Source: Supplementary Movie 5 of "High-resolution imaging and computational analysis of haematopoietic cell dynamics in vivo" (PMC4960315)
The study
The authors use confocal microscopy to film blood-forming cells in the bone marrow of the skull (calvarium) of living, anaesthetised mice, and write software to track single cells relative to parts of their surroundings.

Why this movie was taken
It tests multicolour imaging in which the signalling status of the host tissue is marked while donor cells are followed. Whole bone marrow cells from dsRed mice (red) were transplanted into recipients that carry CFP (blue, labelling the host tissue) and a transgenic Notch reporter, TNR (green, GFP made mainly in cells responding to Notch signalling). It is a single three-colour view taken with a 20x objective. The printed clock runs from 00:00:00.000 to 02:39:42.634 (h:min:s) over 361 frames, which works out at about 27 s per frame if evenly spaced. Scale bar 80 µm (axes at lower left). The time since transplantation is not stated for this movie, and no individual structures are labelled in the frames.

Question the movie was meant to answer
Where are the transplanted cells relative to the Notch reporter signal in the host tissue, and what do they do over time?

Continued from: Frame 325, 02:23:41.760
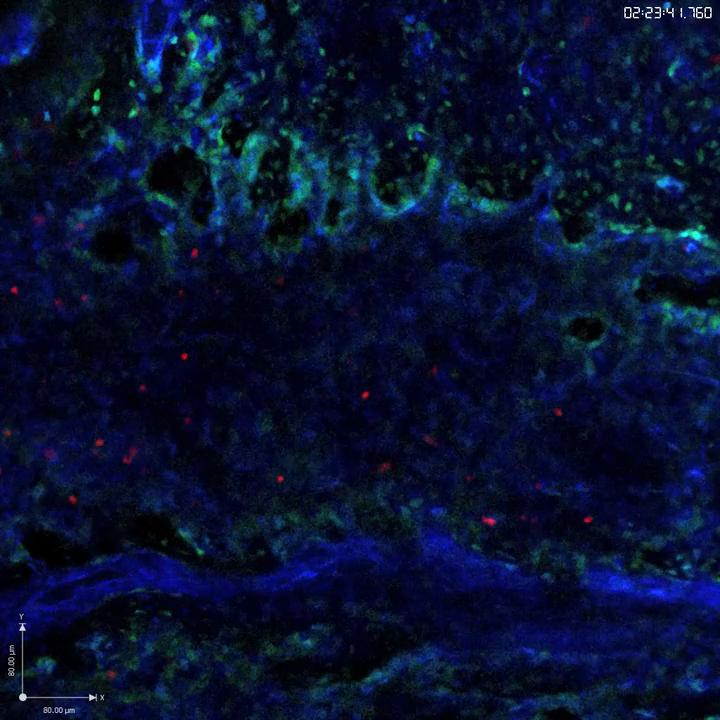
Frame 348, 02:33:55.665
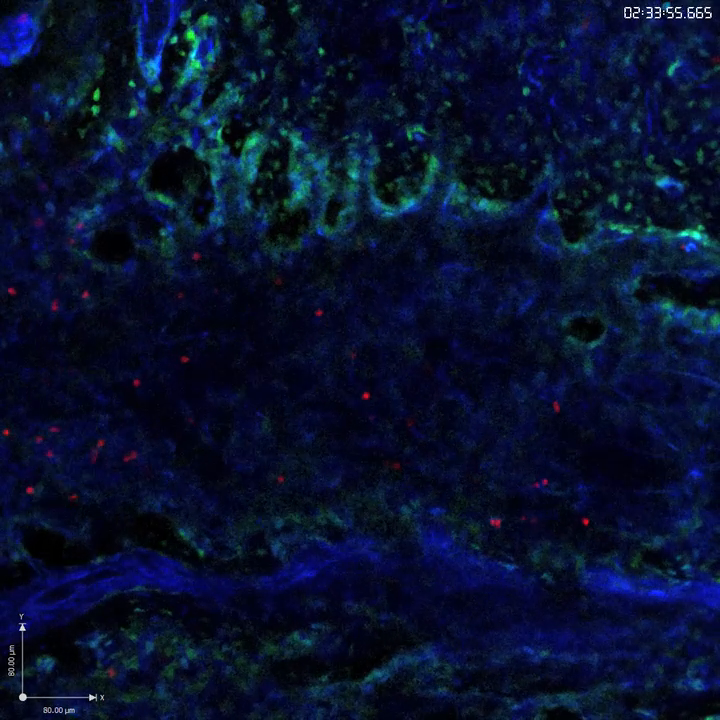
Most donors stay tethered but not frozen. Over ten minutes the central cell moves about 2 µm, while the donor just on the marrow side of the TNR-rich border shifts about 5 µm and dims. The cavities beside it hold still, so part of that shift is probably its own slow crawling.

A few cells travel. The donor that had been crawling away from the border reappears faintly by about 02:25 and creeps some 27 µm more in eight minutes, now alongside the border rather than away from it, still at about 3 µm/min. In TNR-poor marrow, the thinned, elongated donor crawls roughly 35 µm inward, which shows it had not simply sunk out of view, and one cell of the loose cluster moves about 45 µm. Below the isolated cavity, bright spots appear in two successive frames about 35 µm apart and then are gone; this is probably a cell carried past by flow. Near the opposite edge, one donor becomes two-lobed while another lengthens in place; the lobes could be shape change or two touching cells, so this is not evidence of division.

Host CFP and TNR structures deep in the border brighten again in the last frame. This reversal supports my reading of tissue moving through focus, with Notch response unchanged.

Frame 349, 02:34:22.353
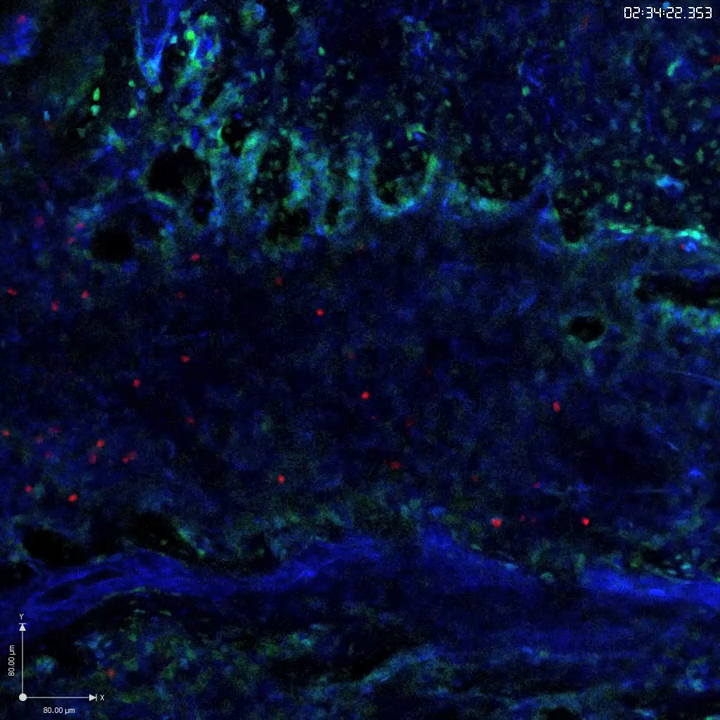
Most donors remain held in place while the marrow at one end of the TNR-rich border slips through focus again. The central donor and those around the border cavities shift only about 1-2 µm in 27 seconds, too little to separate crawling from passive tissue movement. Deeper in the border, the large CFP-marked structure dims and a small patch carrying CFP and TNR signal reappears, much as it did at 02:23:41. Such a quick, repeated exchange fits the same host structures moving in and out of the optical plane, not a changing Notch response.

In TNR-poor marrow toward the opposite edge, the brighter of two closely spaced donors disappears while its dim partner stays. It probably left the plane, although a fast exit along a vessel cannot be excluded. Farther along that edge, one donor brightens in place and a neighbour dims, so small depth differences are likely there too. No donor visibly approaches or enters Notch-responding tissue.

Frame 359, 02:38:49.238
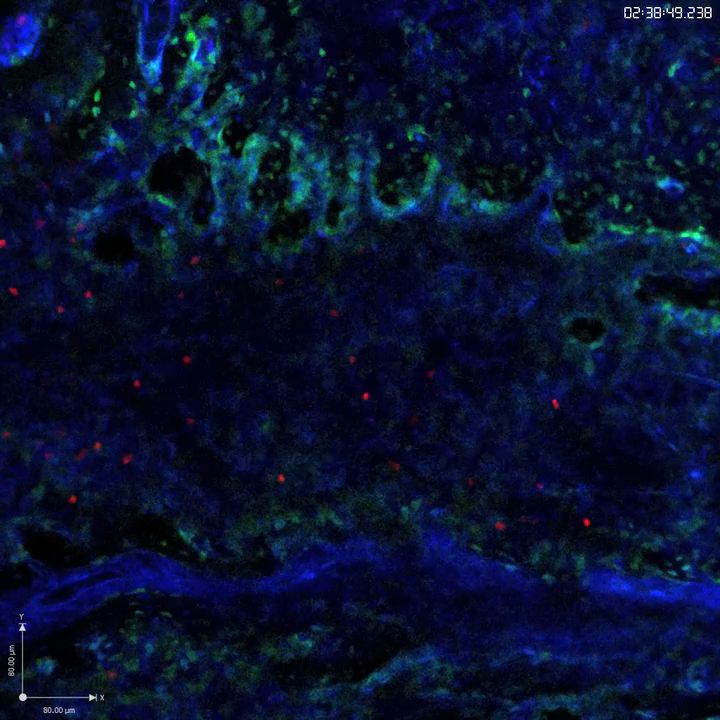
Most donor cells stay held over these four and a half minutes, while a few migrate or pass through the imaged layer. The central donor barely moves. The donor that had been creeping alongside the border turns round: it pauses for about a minute, then heads back along much the same path, about 16 µm by the end, while becoming dimmer. At about 3-4 µm/min it keeps its earlier pace, so a crawling cell here can reverse and search back and forth beside Notch-responding tissue without entering it.

In TNR-poor marrow, about 80 µm from the central donor, another becomes clear within a minute, is brightest near 02:35:42, then dims with little sideways movement. It is probably the donor that has wandered around this spot since 01:54 and faded two minutes earlier only about 15 µm away, dipping in and out of the focal plane. About 40 µm from the central donor, a faint donor brightens in place, probably rising into focus. A bright one arrives late at the limit of view near the border cavities; its origin is unknown.

Deep in the border, the large CFP structure returns as the small CFP-TNR patch disappears, another reversal that fits tissue moving through focus, with no sign of changed Notch response.

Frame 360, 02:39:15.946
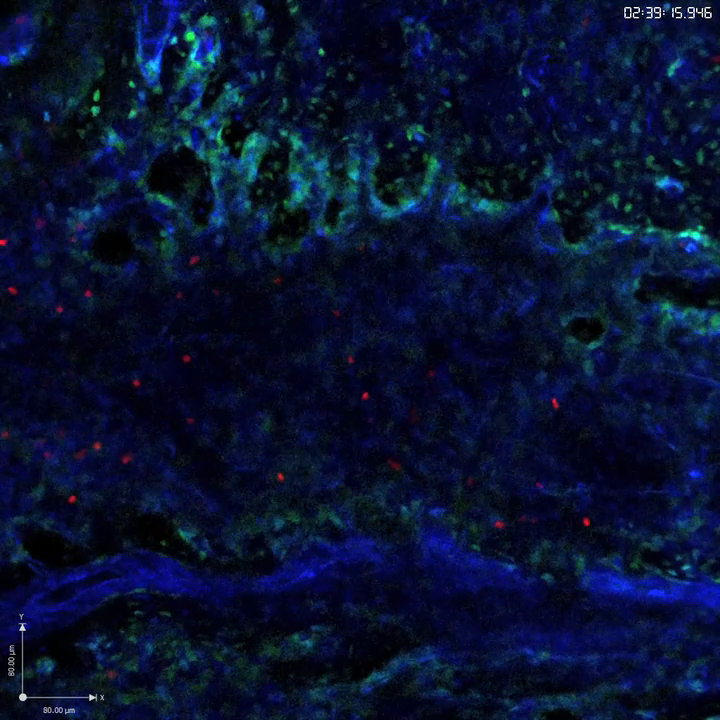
Donor cells remain held in place over these 27 seconds, and no donor clearly arrives, leaves or approaches Notch-responding tissue. The central donor and most others across the marrow shift together by only about 1-2 µm, which fits slight passive movement of the tissue better than separate crawling. The donor in TNR-poor marrow below an isolated cavity looks a little more two-lobed without leaving its site; this is probably a small change in shape or focus, and too slight to suggest division. The late arrival at the limit of view near the border cavities is still there, so it was not just a passing flicker, although its origin remains unknown.

Deep in the border, the large CFP-marked structure dims once more while the TNR-rich border keeps its pattern. This is again probably tissue moving through focus, and the host's recorded Notch response shows no change.

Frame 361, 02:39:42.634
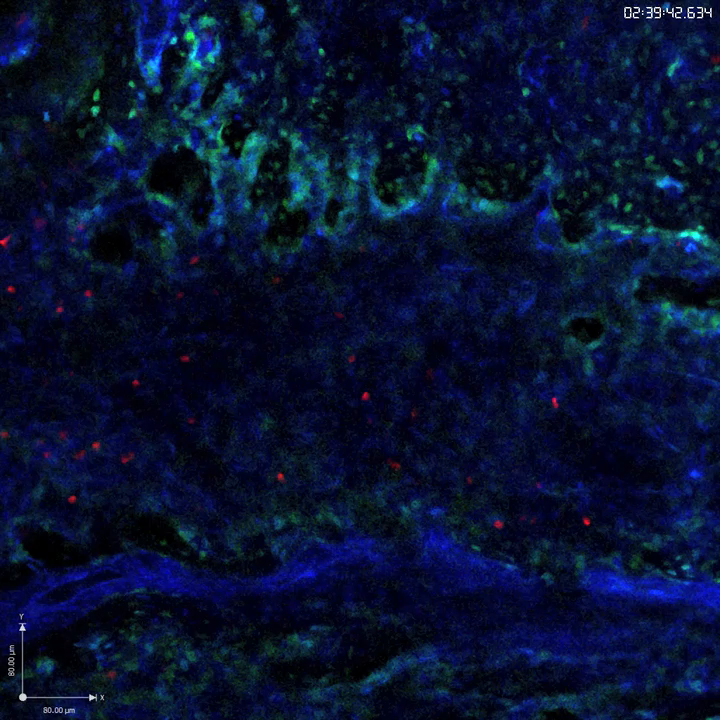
The donor cells end the movie mostly held in place. In these last 27 seconds, the central donor and most others shift by only about 1-2 µm, no more than passive tissue movement. The late arrival at the limit of view near the border cavities is the most active: it changes from compact to angular, with a short extension of several micrometres. That may be an actin-driven protrusion from a cell probing its surroundings, although a cell cut off by the edge of view could also be sliding into it. In the loose cluster, faint members become slightly clearer and one donor looks more two-lobed, too little to separate shape change from focus.

Host TNR keeps its pattern, so no change in recorded Notch response is detectable. Across the movie, most donors occupied TNR-poor marrow, and about a dozen can be followed for nearly the whole time. Two of these lie at the TNR-rich border: one just on its marrow side stays within about 15 µm, and one beside the cavities roams about 40 µm without leaving. Others crossed or passed the border. Proximity to Notch-responding tissue therefore neither prevented nor guaranteed retention here, and the donors' own Notch state remains unknown.

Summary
Skull marrow holds some blood cells by adhesion or confinement, lets others crawl and has more carried through it, probably by blood. Here dsRed donors move through host tissue in which TNR records Notch response.

From 00:00, TNR is strongest along one marrow border, while most donors lie in the TNR-poor interior. About a dozen donors can be followed for nearly the whole 2 h 40 min; the central one stays within about 20 µm. Others crawl at 2-10 µm/min: one crosses a TNR-rich projection (00:23-00:36), one follows a cavity rim (01:51-02:01), and one passes through TNR- and CFP-rich tissue deep in the border (02:11-02:22). A third behaviour is fast transit: donors seen for only a frame or two, or stepping tens to over a hundred micrometres between frames, repeatedly along one line across the interior (00:28, 00:44-00:47, 01:03) and along the border (01:02-01:04). These lines are probably vessels.

The broad TNR pattern persists. Brief, reversing changes deep in the border late on fit tissue moving through focus. Some donor brightening or fading may share that cause, and no division is convincing.

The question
The movie answers this partly. Location is fairly clear: about two-thirds of donor detections lie in the half of the tissue with the weakest TNR, and only 11-13% in the quarter with the strongest, although much of that quarter is bone-like tissue that few donors enter. Behaviour is mixed in both places. In TNR-poor marrow the central donor stays while others crawl past it. At the TNR-rich border, one donor stays within about 15 µm and another remains beside the cavities almost throughout, whereas a rounded donor visits for under four minutes (01:00:30-01:04). The movie shows no consistent attraction or retention, but one field, few border cells and one plane cannot test either. It also does not report Notch signalling in the donors.

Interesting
1. Fast donor sightings cluster on one line through TNR-poor marrow, far more than randomly placed points would, and a slow migrant follows much the same line past the central donor (00:15-00:55). This is probably a sinusoid carrying both crawling and flowing cells. I am fairly confident of the line, less of single-cell identity, because cells jump far between frames. A vessel dye with imaging at about one frame per second would test it.

2. The central donor barely moves beside this route while others come and go. It may be a niche-held progenitor, macrophage or plasma cell near a vessel wall. Retention is clear; identity is unknown. Filming sorted donor populations, then blocking VLA-4 or CXCR4, would test this.

3. Small, separated TNR-positive cells lie in the bone-like region beyond the border. They could be osteocytes with recent Notch activity. I am moderately confident of the location and less so of identity; autofluorescence is possible. Second-harmonic imaging of bone, osteocyte staining, reporter-negative hosts and prolonged Notch inhibition would test it.

